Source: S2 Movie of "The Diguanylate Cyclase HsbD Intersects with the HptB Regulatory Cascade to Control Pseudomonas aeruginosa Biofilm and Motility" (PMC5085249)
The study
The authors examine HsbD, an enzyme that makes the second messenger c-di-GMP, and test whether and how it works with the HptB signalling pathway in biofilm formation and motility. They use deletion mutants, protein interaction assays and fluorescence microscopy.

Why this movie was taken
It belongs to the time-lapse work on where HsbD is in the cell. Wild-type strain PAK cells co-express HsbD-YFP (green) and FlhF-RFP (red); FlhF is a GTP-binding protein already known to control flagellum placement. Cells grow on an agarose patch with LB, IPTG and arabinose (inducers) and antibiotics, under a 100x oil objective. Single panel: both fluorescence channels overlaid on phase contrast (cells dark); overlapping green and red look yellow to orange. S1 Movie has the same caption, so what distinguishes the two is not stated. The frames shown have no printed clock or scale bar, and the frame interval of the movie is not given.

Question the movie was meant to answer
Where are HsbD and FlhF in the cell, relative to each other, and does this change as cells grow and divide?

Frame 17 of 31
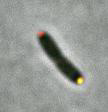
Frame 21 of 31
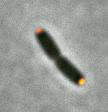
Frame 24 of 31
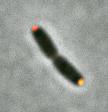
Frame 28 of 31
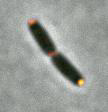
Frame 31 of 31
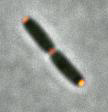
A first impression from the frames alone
HsbD may begin to return to the poor pole just as the daughters become separate compartments. Seen: the poor old pole looks almost purely FlhF-RFP in frames 22 to 27, then keeps a mixed orange tint through frames 28 to 31, the same frames in which the septum is narrowest and carries an FlhF band. The earlier notes treat these as two events. Inference: the rich pole may act as a winner-take-all sink for HsbD while the cytoplasm is shared. Once the septum closes, the poor daughter's own HsbD would no longer be drained and could refill its pole. This would tie the earlier loss and the late return to one mechanism, competition for a shared pool relieved by cytokinesis, and it fits the clear HsbD return near separation in S1. A fall in FlhF-RFP at that pole or chroma compression could also produce the tint.

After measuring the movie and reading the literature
Enzyme returns to its emptied pole near division
In two of two filmed Pseudomonas cells, a signalling enzyme that had left one end of the cell starts to come back, faintly in this movie, around the time the two daughters separate, as the authors already report; why it comes back was not tested.

The cause was not tested: there are no raw channels, no closure marker, no bleaching of one half and no septation block. What can be judged is whether HsbD comes back to its emptied pole, and roughly when.

HsbD makes c-di-GMP and sits with FlhF at the cell poles. In S2 both poles carry it at first; it then leaves the upper-left pole, which becomes almost purely FlhF-RFP. With the grey phase image subtracted, YFP there averages 734 in frames 22-27, barely above the cell body, and 1,163 in frames 28-31, while RFP falls only 9%. Six sham spots along the cell show no matching rise, a simulated red-only spot gives negative green, and sharpness is flat. So the orange tint is mostly added YFP in this one cell. Two results weaken it: rich-pole green jumps briefly at frame 28 too, and once a linear trend is removed the step is not significant (p=0.17). A slow ramp fits as well as a sudden return, which loosens the proposed tie to septum closure.

S1 repeats the loss and return strongly, making 2 of 2 cells. Its pole falls from about 6,000 to 750-1,130 and climbs from about frames 19-20 to 4,300, after the neck has stopped narrowing and before the daughters slide apart. In S2 the rise accompanies the midcell FlhF band and a relaxing bend. Late timing is seen; closure is not.

The mechanism stays open. For competition: in S2 the poor pole loses about 2,000 units as the rich pole gains about 1,750, though clipped. Against: the rich pole later loses half its YFP without the poor pole gaining much, which may be bleaching; diffuse green in S1 falls equally in both daughters; and S1's rich pole is saturated. A signal-gated pole is at least as plausible, since both-pole HsbD-Cter rises from 15% to 51% without HptB, but those are static counts and the authors see no change in dynamics. New synthesis is also possible.

The paper reports the event in its text and plots it in Fig 9C, with a cartoon in Fig 11B. S9 Fig was not available. I found no shared-pool mechanism in the passages searched. Related polar resets at division are known in Agrobacterium and Myxococcus. What is left is a small refinement: the return may begin just before visible separation.

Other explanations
(1) Shared-pool competition relieved by septum closure (0.2; closure itself unseen, 0 of 2 cells). For: S2 poor pole loses about 2,000 (frames 4-11) while the rich pole gains about 1,750 (3,101 to 4,848; clipped); return late in division in 2 of 2 cells; S1 diffuse green in the poor daughter falls 16.0 to 7.6 per px over frames 19-31 as its pole refills. Against or neutral: the S1 sister's diffuse green falls as much (15.6 to 8.2); the S2 rich pole loses about half its YFP (4,745 to 2,442, frames 12-27) while the poor pole gains little, unlike a steady sink (bleaching or dilution may mimic it); S2 diffuse green does not fall as the pole gains; the S2 onset cannot be told from a ramp that starts before the neck is at its narrowest; S1 rich-pole green is clipped throughout. (2) Gated affinity (0.4). For: HsbD-Cter at both poles in 15% of wild-type and 51% of delta-hptB cells. Against: static counts of a truncated protein; the authors say HptB does not seem to affect the cell-cycle dynamics; no switch is seen here. (3) New synthesis from the IPTG-induced plasmid (0.2): not separable. (4) RFP fall or chroma compression as the whole cause (0.1): RFP fell only 9%, green itself rose, and the simulated bleed is negative. Against this dismissal: poor-pole green tracks RFP in frames 11-27 (slope 0.16, r=0.77). (5) Focus or chromatic shift as the cell pivots (0.1): sharpness flat, but the midcell RFP rise and the brief rich-pole green jump at frame 28 keep it possible. Rivals 4 and 5 concern whether the rise is real; 1-3 concern its cause.

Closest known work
Nearest: PMC5085249 (source, opened). Same: HsbD leaves one pole and returns at division. Left as new: only that measurable increase may begin slightly before the daughters visibly separate, in 2 of 2 cells. Others opened in part: PMC3861689, Pch-mCherry partitioned to one pole at division in P. aeruginosa, a different enzyme, no loss-and-return course in the passages read; PMC5553026, A. tumefaciens PopZ moves from old to new pole around division and PdhS2 leaves and later returns, with a photoconversion test that HsbD lacks; PMC5957405, E. coli Tsr with a stable old pole and leaky new pole exchanging with mobile protein, no refill on septum closure in the passages read; PMC11255338, M. xanthus RomR leaves old poles and is reallocated at cytokinesis, with DmxA at the septum. Not opened: PMC5916526, winner-takes-all models of Rho-GTPase clusters (search entry only).

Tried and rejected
Automatic neck width failed in S1 after frame 25 when daughters overlapped; not used there. Large-region pole sums were too noisy to resolve the S2 rise (1,234 and 401 in frames 26 and 27; 975-1,221 in frames 28-31). Test for an abrupt onset at frame 28: not supported beyond a ramp. Pool-conservation test: defeated by clipping and unknown bleaching. Diffuse green by daughter in S1: does not discriminate. RFP fall, chroma bleed and defocus: disfavoured as whole causes, not excluded. The slow green rise before frame 28 may be RFP leak and is not counted as return. Request for S9 Fig failed.

